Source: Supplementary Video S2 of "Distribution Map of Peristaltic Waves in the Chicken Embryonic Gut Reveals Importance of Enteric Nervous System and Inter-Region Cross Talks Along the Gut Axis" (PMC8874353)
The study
The authors dissect the gut from the duodenum to the cloaca out of chicken embryos, pin it in a dish of warm medium (38.5°C), film it with a stereomicroscope, and use kymographs to map where contraction waves start along the gut.

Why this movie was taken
To examine the embryonic day 12 (E12) jejunum after ablation of the enteric nervous system (ENS). The neural tube at the vagal level (somites 1–7), the source of the neural crest cells that form the ENS here, was cut out at E1.5. After a title card there is one panel in ordinary light, with no fluorescent marker. Brackets labelled Zone 2 and Zone 3 mark stretches of jejunum that the authors numbered using unoperated guts. Any red arrows are the authors' marks for where a wave starts. Images were taken at two frames per second; the clock shows min:sec and ×20 is probably playback speed. No scale bar is visible in the frames supplied.

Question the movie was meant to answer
In a jejunum whose ENS precursors were removed, does the gut wall contract, and if so, where do contractions start and which way do they travel?

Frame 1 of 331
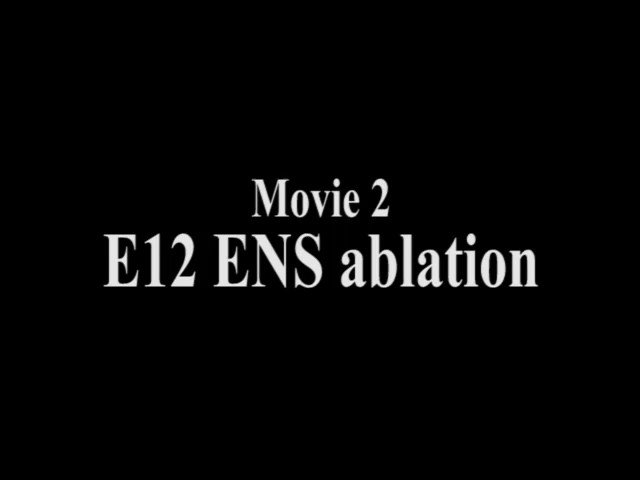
The embryonic jejunum is a tube of epithelium and mesenchyme wrapped in smooth muscle, with circular muscle that narrows the tube where it contracts. In other studies of chick gut, waves of contraction appear before enteric neurons can drive them: calcium entry excites the muscle, and the activity spreads from cell to cell, probably through gap junctions. Interstitial cells of Cajal, which pace the mature gut and come from gut mesoderm rather than neural crest, may contribute as they differentiate. Enteric neurons, descended mainly from vagal neural crest that colonises the gut from the front backwards, later coordinate or bias this activity.

Removing the vagal neural tube at E1.5 should leave the muscle and mesodermal pacemaker candidates in place while taking away most of the neurons. If waves persist, the wall can generate them itself; if they still start at preferred sites, those sites don't require the ENS to be set up. Silence or scattered origins would point to a neural role, although incomplete ablation or surgical damage would need excluding.

The frame is only a title naming an E12 ENS-ablated gut, so the tissue's state, its contractions and the completeness of neuron loss cannot yet be judged.

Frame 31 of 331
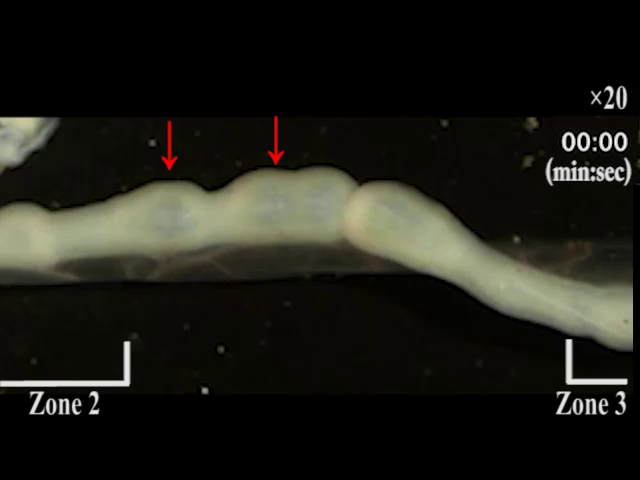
The ENS-ablated jejunum has formed a continuous tube with its mesentery and vessels still attached, so losing the vagal crest source has not prevented the gut from being built. Its calibre is uneven: swollen stretches with greyer, more translucent centres, probably where fluid in the lumen distends the wall, alternate with narrower ones, and a deep crease cuts across the tube between the zones. Circular muscle shortening could narrow these places and push fluid into relaxed neighbours, but one still moment at 00:00 can't separate active contraction from resting shape, or the crease from a simple fold.

The authors mark two wave origins, both on wide segments between Zones 2 and 3 rather than inside either bracket. If waves do start there, the wall can excite itself without its normal neuronal supply. Their position alone would be only weak evidence that the ENS helps place origins, because sites outside the numbered zones are also reported to be frequent in unoperated guts (PMC9465477). Initiation and direction are not yet visible.

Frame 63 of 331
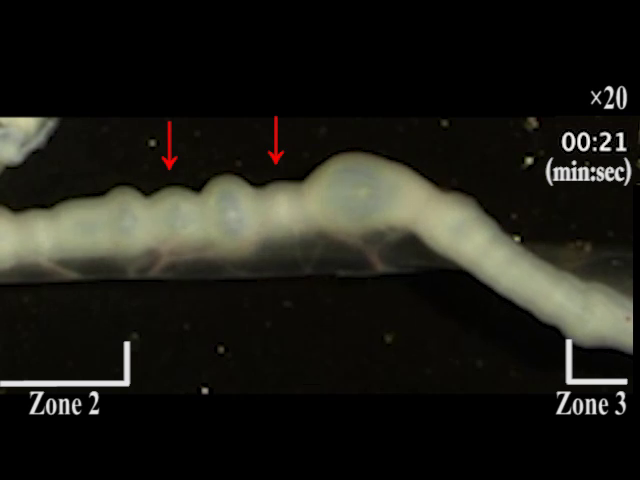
The ENS-ablated jejunum contracts actively, and new waves start at both marked sites. Circular muscle at the site nearer Zone 2 tightens by about 00:07, and the second site follows by 00:10. Each narrow ring broadens in both directions, so the swelling trapped between them shrinks from its two ends. At 00:21 the first site is widening slightly again, as if its muscle is relaxing behind the departing fronts. The muscle layer, perhaps with mesodermal pacemaker cells, probably fires locally and passes excitation on through coupled neighbours. The separate start times suggest two origins rather than one wave passing both, though residual neurons cannot be excluded.

The deep crease now looks like a contraction ring, not a simple fold: it travels toward Zone 3 while another narrowing approaches from the Zone 3 side. The bulge between them rounds up and collapses by 00:21, while the swelling on the Zone 2 side enlarges, probably receiving displaced fluid. Opposing fronts appear to meet there.

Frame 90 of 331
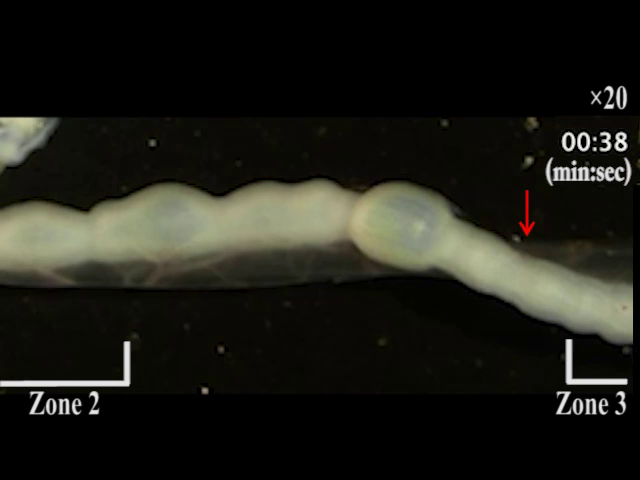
The wave from the second marked origin now drives lumen fluid toward Zone 3. Its tight ring moves up behind the large swelling, and between 00:23 and 00:27 the narrow segment ahead, where opposing fronts appeared to meet, widens and fills. Its muscle has probably relaxed enough to yield to the pressure. From about 00:30 the ring almost stalls, while the far end of the swelling slowly closes back toward it, so the trapped pocket shortens and rounds up. The ring may be working against a contracted, resistant segment ahead.

Behind the wave, the swelling between the first two origins is emptied by about 00:26, and small swellings around the first origin merge into broader ones as fluid returns to relaxed wall.

At 00:33 the authors mark a third origin, just outside Zone 3, where narrowing is still subtle at 00:38. The front closing the far end of the pocket travels toward Zone 2 but is too early to come from that contraction: it was already within about half a gut width of the site by 00:23. An earlier, unmarked contraction near this site probably launched it. Another start outside the brackets supports several origins without the normal ENS, although comparison with unoperated guts is needed.

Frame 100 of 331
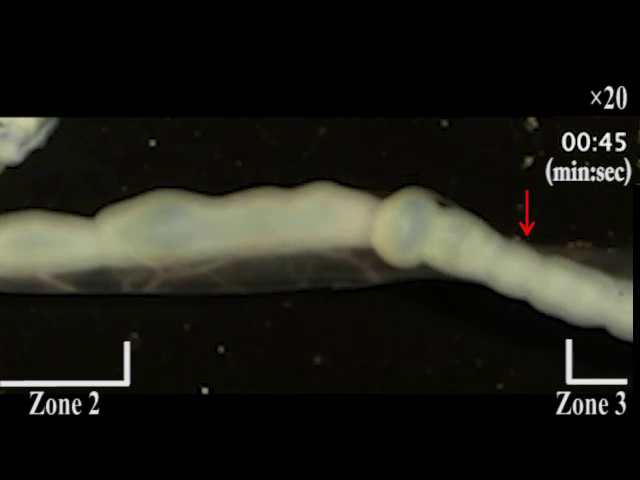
The ring behind the trapped pocket has started to advance again, and the segment ahead is beginning to accept fluid. Circular muscle squeezes the pocket from its Zone 2 side, mostly after 00:41, so the rounded bulge becomes a short disc by 00:45. The wall just beyond it widens and turns slightly more translucent, so some of the lost volume has probably leaked forward as that muscle relaxes.

The third marked site has contracted locally, and its narrowing already spreads both ways. A single shallow waist there at about 00:38 splits into two, which lie roughly two-thirds of a gut width apart by 00:45, while the wall between them begins to widen again. One shallow front therefore heads toward Zone 2 and the other toward Zone 3, as expected of excitation spreading through coupled muscle from a local start. The pocket's far end was closing before this waist formed, so an earlier front must account for that.

Behind the ring the wall stays wide and its bulges smooth together, as expected of muscle relaxing after a wave.

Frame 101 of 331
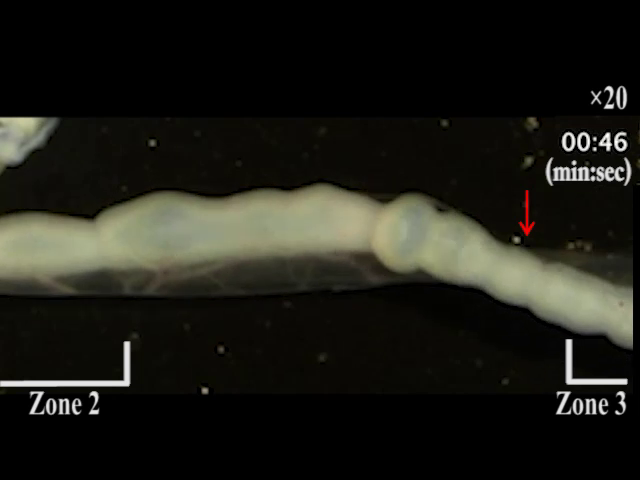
The ENS-ablated jejunum shifts bodily here, with no new wave. From the trapped pocket to Zone 3, the tube swings by about an eighth of its width toward the mesentery side, while the Zone 2 side moves much less and nearby particles in the dish stay put, so the tissue itself is displaced. Both edges move together and the calibre barely changes, which argues against local circular squeezing. Contraction elsewhere, perhaps beyond the filmed stretch, probably tugs the flexible tube through its wall or mesentery. Longitudinal shortening or movement of the medium is also possible, and video compression may make the step look more abrupt than it was.

The ring behind the pocket stays tight, and the pocket keeps its disc shape, so little further fluid seems to have passed. The two shallow waists spreading from the third origin ride along with the tube without clearly deepening, so this sideways shift should not be mistaken for their propagation.

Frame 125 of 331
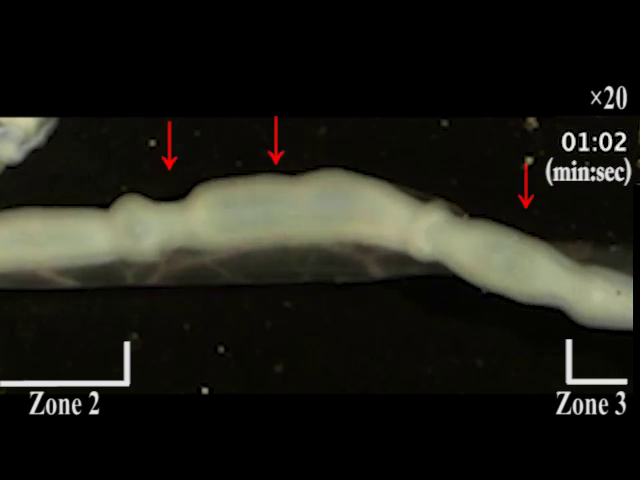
Two contraction fronts converge on the trapped pocket and empty it. The ring on its Zone 2 side pushes fluid into the next segment, so two adjoining bulges at 00:49 become one by 00:51. The bulge then stops advancing and slips slightly back toward Zone 2 while narrow gut holds its Zone 3 side, and it collapses to a small collar by 01:02. The third origin's waist meanwhile shifts toward Zone 3, and the wall between it and the pocket refills. That origin therefore probably sent waves both ways, one ending at the pocket, as excitable waves do when each meets muscle still refractory behind the other.

At 00:59 the authors mark three more starts, again outside the brackets. Beside Zone 2, circular muscle clearly tightens, pinching off a small bulge. The middle site remains wide. The third mark returns to nearly its earlier position, hinting that the wall keeps some preferred sites despite ENS ablation, though its new narrowing isn't yet visible.

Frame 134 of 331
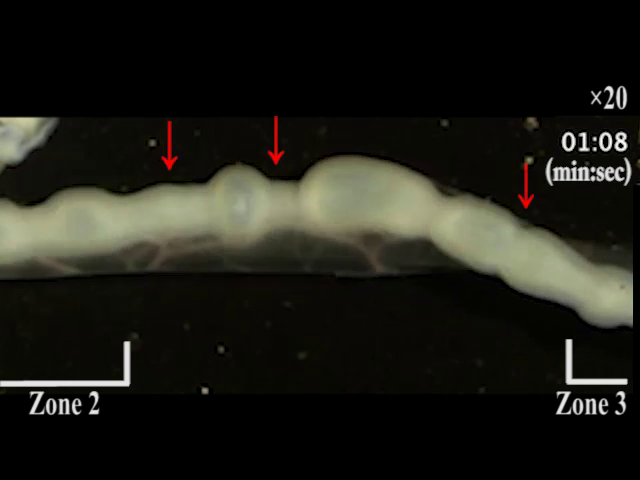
The middle and third marked sites now fire too, each as its own origin. At the middle site, circular muscle cinches a thin ring into wide gut by 01:03, with relaxed wall on both sides, so this is unlikely to be a front arriving from elsewhere. The ring deepens within about two seconds, then broadens as excitation probably spreads through coupled muscle. The first site's wave also spreads: toward Zone 2 it flattens the small bulge and fluid gathers in a new swelling inside that zone, while its other front nears the middle wave and squeezes the gut between them into a disc. The first site itself starts to widen, probably relaxing.

At 01:08 an unmarked site also contracts, inside Zone 2: circular muscle notches wide wall there, with wider gut on both sides, so the numbered zone is not silent.

On the Zone 3 side, displaced fluid rounds up the large swelling as the old collar is absorbed into a waist. By 01:07 a shallow waist appears beside the third mark, about 30 seconds after the previous one there, supporting repeated firing from nearly the same place. These staggered waves suggest local excitability without the normal ENS, rather than one fixed direction of travel.

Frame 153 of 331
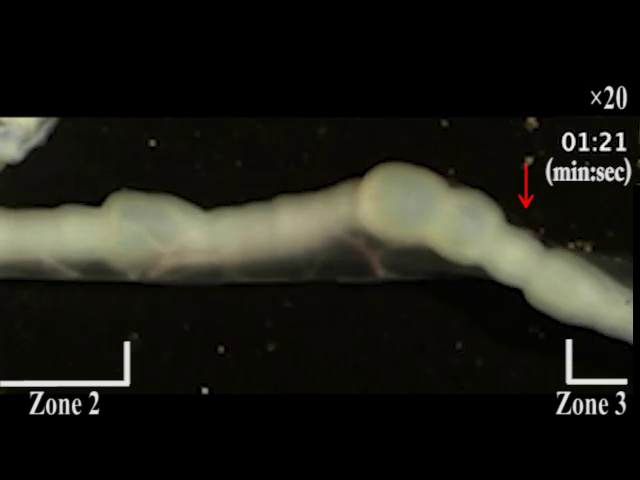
The first and middle waves have met, and the wall between them relaxes. Instead of being pinched off, the trapped disc lengthens and flattens from 01:10 to 01:14, as expected if each front stopped at the other's refractory muscle. Its bulge disappears by 01:17 as the swelling at Zone 2's edge enlarges, so fluid probably flows back through the relaxed first site. That swelling also shifts out of Zone 2 toward Zone 3, leaving narrower gut behind it. The wave pushing it is the one that began at the unmarked site inside Zone 2: by 01:12 the narrowing has spread from that notch in both directions, and its front then advances toward Zone 3.

The middle wave's other front advances toward Zone 3, shortening and rounding the large swelling. The third site's narrowing meanwhile broadens both ways: its waist edges toward Zone 3, and the small bulge on its other side shrinks. Fluid is again caught between opposing fronts, so circular muscle without its normal ENS repeats the collision pattern near the same place, moving contents back and forth rather than steadily onward.

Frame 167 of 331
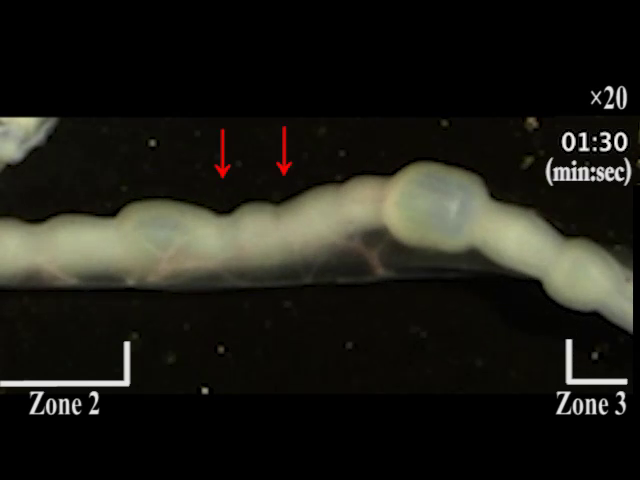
Two new waves start in the ENS-ablated wall beside the Zone 2 swelling, in gut that had relaxed after the first and middle waves met. Circular muscle first notches that smooth stretch by 01:27; by 01:30 narrowings at both marked sites pinch off a small bulge between them. One lies close to the middle site that fired about 25 seconds earlier, so this muscle, or mesodermal pacemaker cells within it, regains excitability within that time. Neither marked wave has clearly travelled yet. Inside Zone 2, a shallow narrowing stands out near the earlier unmarked site as wall on both sides refills, which may be a fresh contraction or a residual one.

Further along, the middle wave's front keeps advancing toward Zone 3 while the far end of the trapped fluid barely moves. Pressure erases the crease between the two bulges by about 01:27, and they merge into one shorter, rounder pocket. The third site has relaxed and refilled between its departing fronts, which strengthens the two-way reading. Its Zone 3-side front shortens the bulge inside Zone 3, whose far end also narrows, probably as another wave arrives from beyond the filmed stretch.

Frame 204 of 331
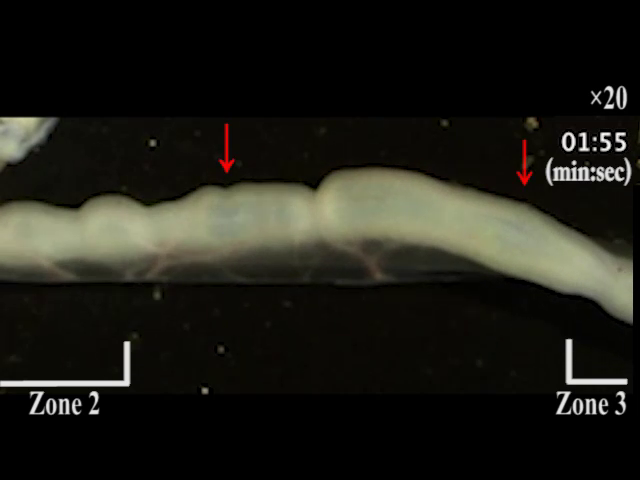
The wall completes a round of collisions and relaxes. Between 01:34 and 01:38 the trapped pocket disappears, while relaxed gut behind it widens toward the second recent origin. Fluid therefore probably flowed back toward Zone 2 as the opposing fronts met. The small bulge between the paired origins flattens by 01:42. Beside Zone 2, the swelling is squeezed into a collar by 01:47 as fluid fills the relaxed first site, and the collar is gone by 01:51. The Zone 3 bulge shrinks too, leaving long, smooth gut. Inside Zone 2, the shallow narrowing spreads both ways, so it was a fresh wave; its front enters the gut beside that zone.

One ring persists: the second origin's front creeps toward Zone 3 without reaching the far end. After an initial stall it moves at about the pace of the other fronts, so it lasts because it has a long relaxed stretch to cross, not because it is unusually slow.

At about 01:54 the authors mark two new starts outside the brackets. One nearly reuses the first recent site about 25 seconds later, and the other nearly reuses the third site beside Zone 3, supporting recurrent local excitability without the normal ENS. Only a faint notch shows at the first, and narrowing at the other isn't yet clear.

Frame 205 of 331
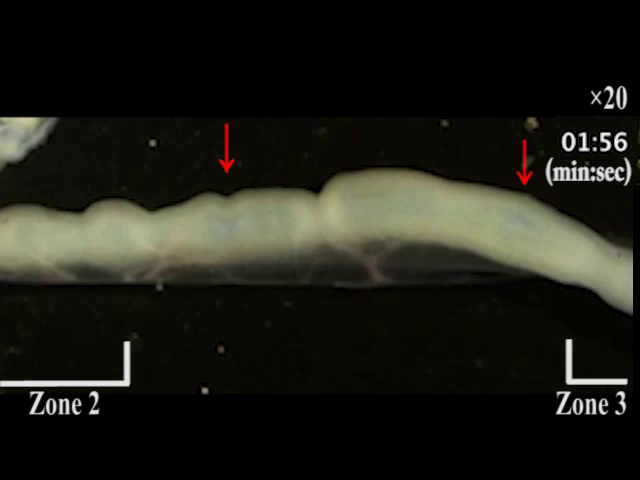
The ENS-ablated jejunum is mainly displaced within a second, while muscle at the first newly marked site begins to tighten. The Zone 2 side sinks toward its mesentery and the Zone 3 side lifts away from it, most strongly at the far end. Most particles in the dish stay put, so the tissue itself moves. Longitudinal shortening or contraction beyond the filmed stretch probably tugs the flexible tube, although movement of the medium is possible.

At the first site, the faint notch becomes a clearer dip between two low swellings, supporting a local contraction beginning in relaxed wall. Its spread isn't yet visible. Beside Zone 3, the outline bends more sharply, but both edges lift together and leave little sign of an inward waist; this start still rests on the authors' mark.

The persistent ring stays tight and shifts slightly toward Zone 3 along with neighbouring bulges, so this small movement doesn't demonstrate propagation.

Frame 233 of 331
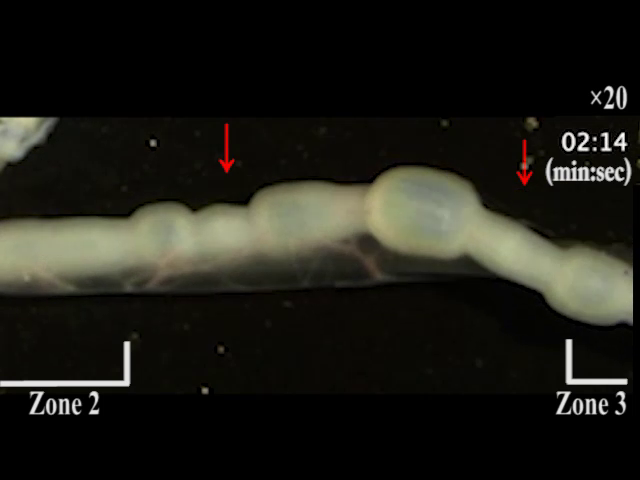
The marked site beside Zone 3 fires again, about 54 seconds after its last contraction. Circular muscle there notches wide, relaxed wall at 02:01 and closes into a tight ring by 02:05, with no front arriving from either side, so this is a genuine local origin. The narrowing then lengthens toward both zones at similar speeds, as expected if excitation spreads evenly through coupled muscle with no built-in direction. Its centre stays narrow while its fronts advance, so each contraction lasts many seconds.

One front pushes fluid into a bulge at Zone 3. The other approaches the persistent ring, itself creeping toward Zone 3, and the long swelling between them shortens and rounds up into a tense pocket, setting up another collision.

The first site's contraction also spreads both ways, and its centre bulges slightly by 02:14, probably relaxing. On its Zone 2 side, two small bulges merge as the front that began inside Zone 2 nears, while the wall behind that front is now smooth. The ENS-ablated wall thus keeps generating two-way waves.

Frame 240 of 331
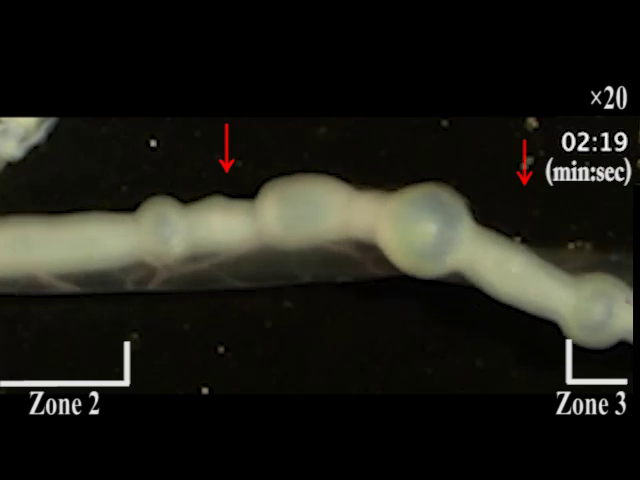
The ENS-ablated wall now squeezes both trapped pockets on the Zone 3 side from their two ends. The large pocket shortens steadily from barrel to near-sphere by 02:19, with its Zone 2 end moving in more than its other end. The contracted collar behind it lengthens, so the persistent ring is still propagating toward Zone 3. The pocket stays wide, probably because closed muscle on both sides holds in its fluid.

The Zone 3-side origin's other front moves into Zone 3 and rounds up the bulge there, while a new neck at the bulge's far end suggests a wave arriving from beyond the filmed stretch. Between its departing fronts, the origin widens slightly, as if its muscle is beginning to relax.

The first origin's front also rounds up the neighbouring swelling, and the small bulge at Zone 2's edge keeps shrinking. The whole Zone 3 side sinks toward the mesentery, probably pulled by contraction or bending of the tube, so part of its movement is displacement rather than propagation.

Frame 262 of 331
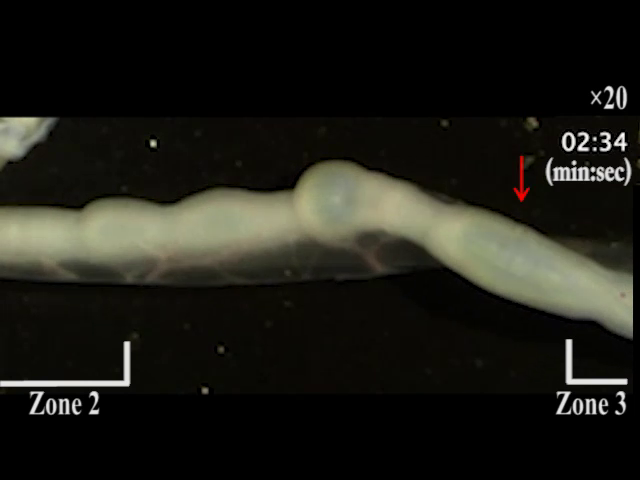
The fronts from the persistent ring and the Zone 3-side origin meet, emptying the large pocket into muscle that has just relaxed. Fluid breaks through quickly: by 02:21 the near-spherical pocket lengthens and shrinks while the recently contracted origin swells into a spindle, and the pocket is gone by 02:29. The Zone 3 bulge also vanishes by 02:26, so the spindle is probably filled from both ends.

Nearer Zone 2, another collision flattens the small bulge by about 02:23, leaving a shallow waist as fluid refills the first origin. That origin's other front keeps moving toward Zone 3, rounding the neighbouring swelling into a ball against still-contracted gut. Inside Zone 2 a new wave starts in view at 02:21: circular muscle notches smooth, relaxed wall with wider gut on both sides, at nearly the place that fired before, and the narrowing then spreads both ways. The authors leave this origin unmarked.

At 02:29 the authors mark almost the same Zone 3-side site again, about 35 seconds after its previous mark. The wall there is still wide at 02:34, so renewed firing, which would support a recurrent preferred site despite ENS ablation, isn't yet visible.

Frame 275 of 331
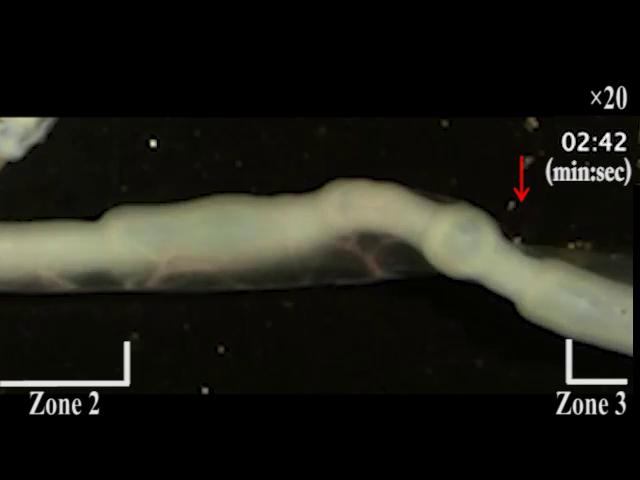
The recently refilled wall beside Zone 3 fires again, confirming the authors' mark. Circular muscle notches the wide spindle by about 02:36, with no front arriving from either side, and closes into a tight ring by 02:38. The previous notch appeared here about 35 seconds earlier, supporting a recurrent preferred site without the normal ENS. A locally excitable patch of muscle or mesodermal pacemaker cells probably recovers fastest here, though residual neurons remain possible. The ring lengthens into a neck by 02:42, about equally toward both zones. Toward Zone 3 the formerly narrow gut has relaxed and widened, while on the Zone 2 side fluid is held in a rounded pocket against gut that is still narrow.

Nearer Zone 2, the ball collapses mostly after 02:38 and is gone by 02:42, so its opposing fronts have probably met. The swellings toward Zone 2 merge and widen, consistent with fluid flowing back through relaxed wall. Behind them, the front that began inside Zone 2 crosses to the edge of that bracket and creeps toward Zone 3.

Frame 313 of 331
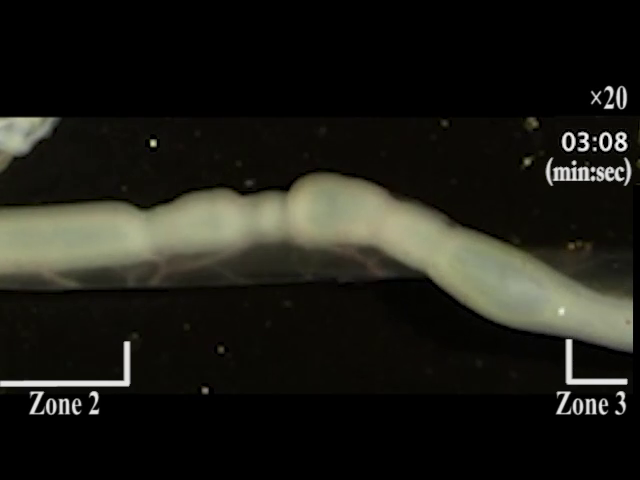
The ENS-ablated wall starts another local wave in the long, relaxed swelling beside Zone 2. The newly marked site, again outside the brackets, lies almost where waves started at about 01:27 and 01:55. By 02:51 circular muscle there has cut the swelling in two, and the narrowing then broadens both ways. Its Zone 2 front meets the one creeping from that zone: the bulge between them thins to a collar by 02:59 and is gone by 03:03, when relaxed gut on the Zone 2 side has widened. The origin then partly refills, while its other front creeps toward Zone 3 and rounds up the bulge ahead.

Near Zone 3, the pocket resists until about 02:55, then empties by 02:59. The recurrent site relaxes and fills into a spindle, which enlarges further as the Zone 3 ball disappears after 03:03, so both neighbouring pockets probably drain back into it. The spindle hasn't refired about 32 seconds after its last notch, still compatible with the earlier interval near 35 seconds. The notch deepening at Zone 2's edge may be a new contraction or only residual narrowing.

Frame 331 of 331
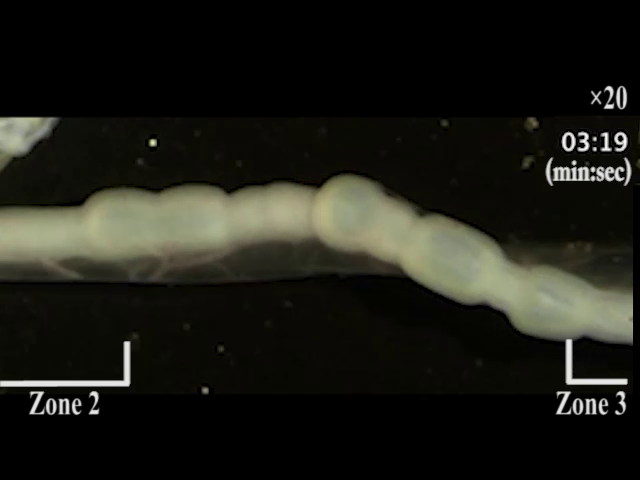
The recurrent site near Zone 3 fires again in the ENS-ablated wall. Circular muscle faintly dents the relaxed spindle by 03:11, notches it clearly by 03:13 and tightens into a ring by 03:16 that broadens into a neck, with no front arriving from either side. That is about 35 seconds after its last firing, as before, so a local patch of muscle or mesodermal pacemaker cells may be recovering on a fairly regular cycle. Toward Zone 2, fluid first fills relaxed gut; after 03:16 a second constriction closes off the pocket beside the ball, probably a new local contraction.

At 03:12 the unmarked site inside Zone 2 fires too: a sharp notch appears in wide wall with wider gut on both sides, then spreads both ways, and its front rounds up the swelling and advances toward Zone 3. The notch at Zone 2's edge grows shallower, favouring residual narrowing.

Overall, the wall contracts without its normal neuronal supply, from recurring sites between the brackets and at least one inside Zone 2, sending waves both ways. The ENS may therefore influence where waves start rather than whether they do, but this needs unoperated comparisons and confirmed neuron loss.

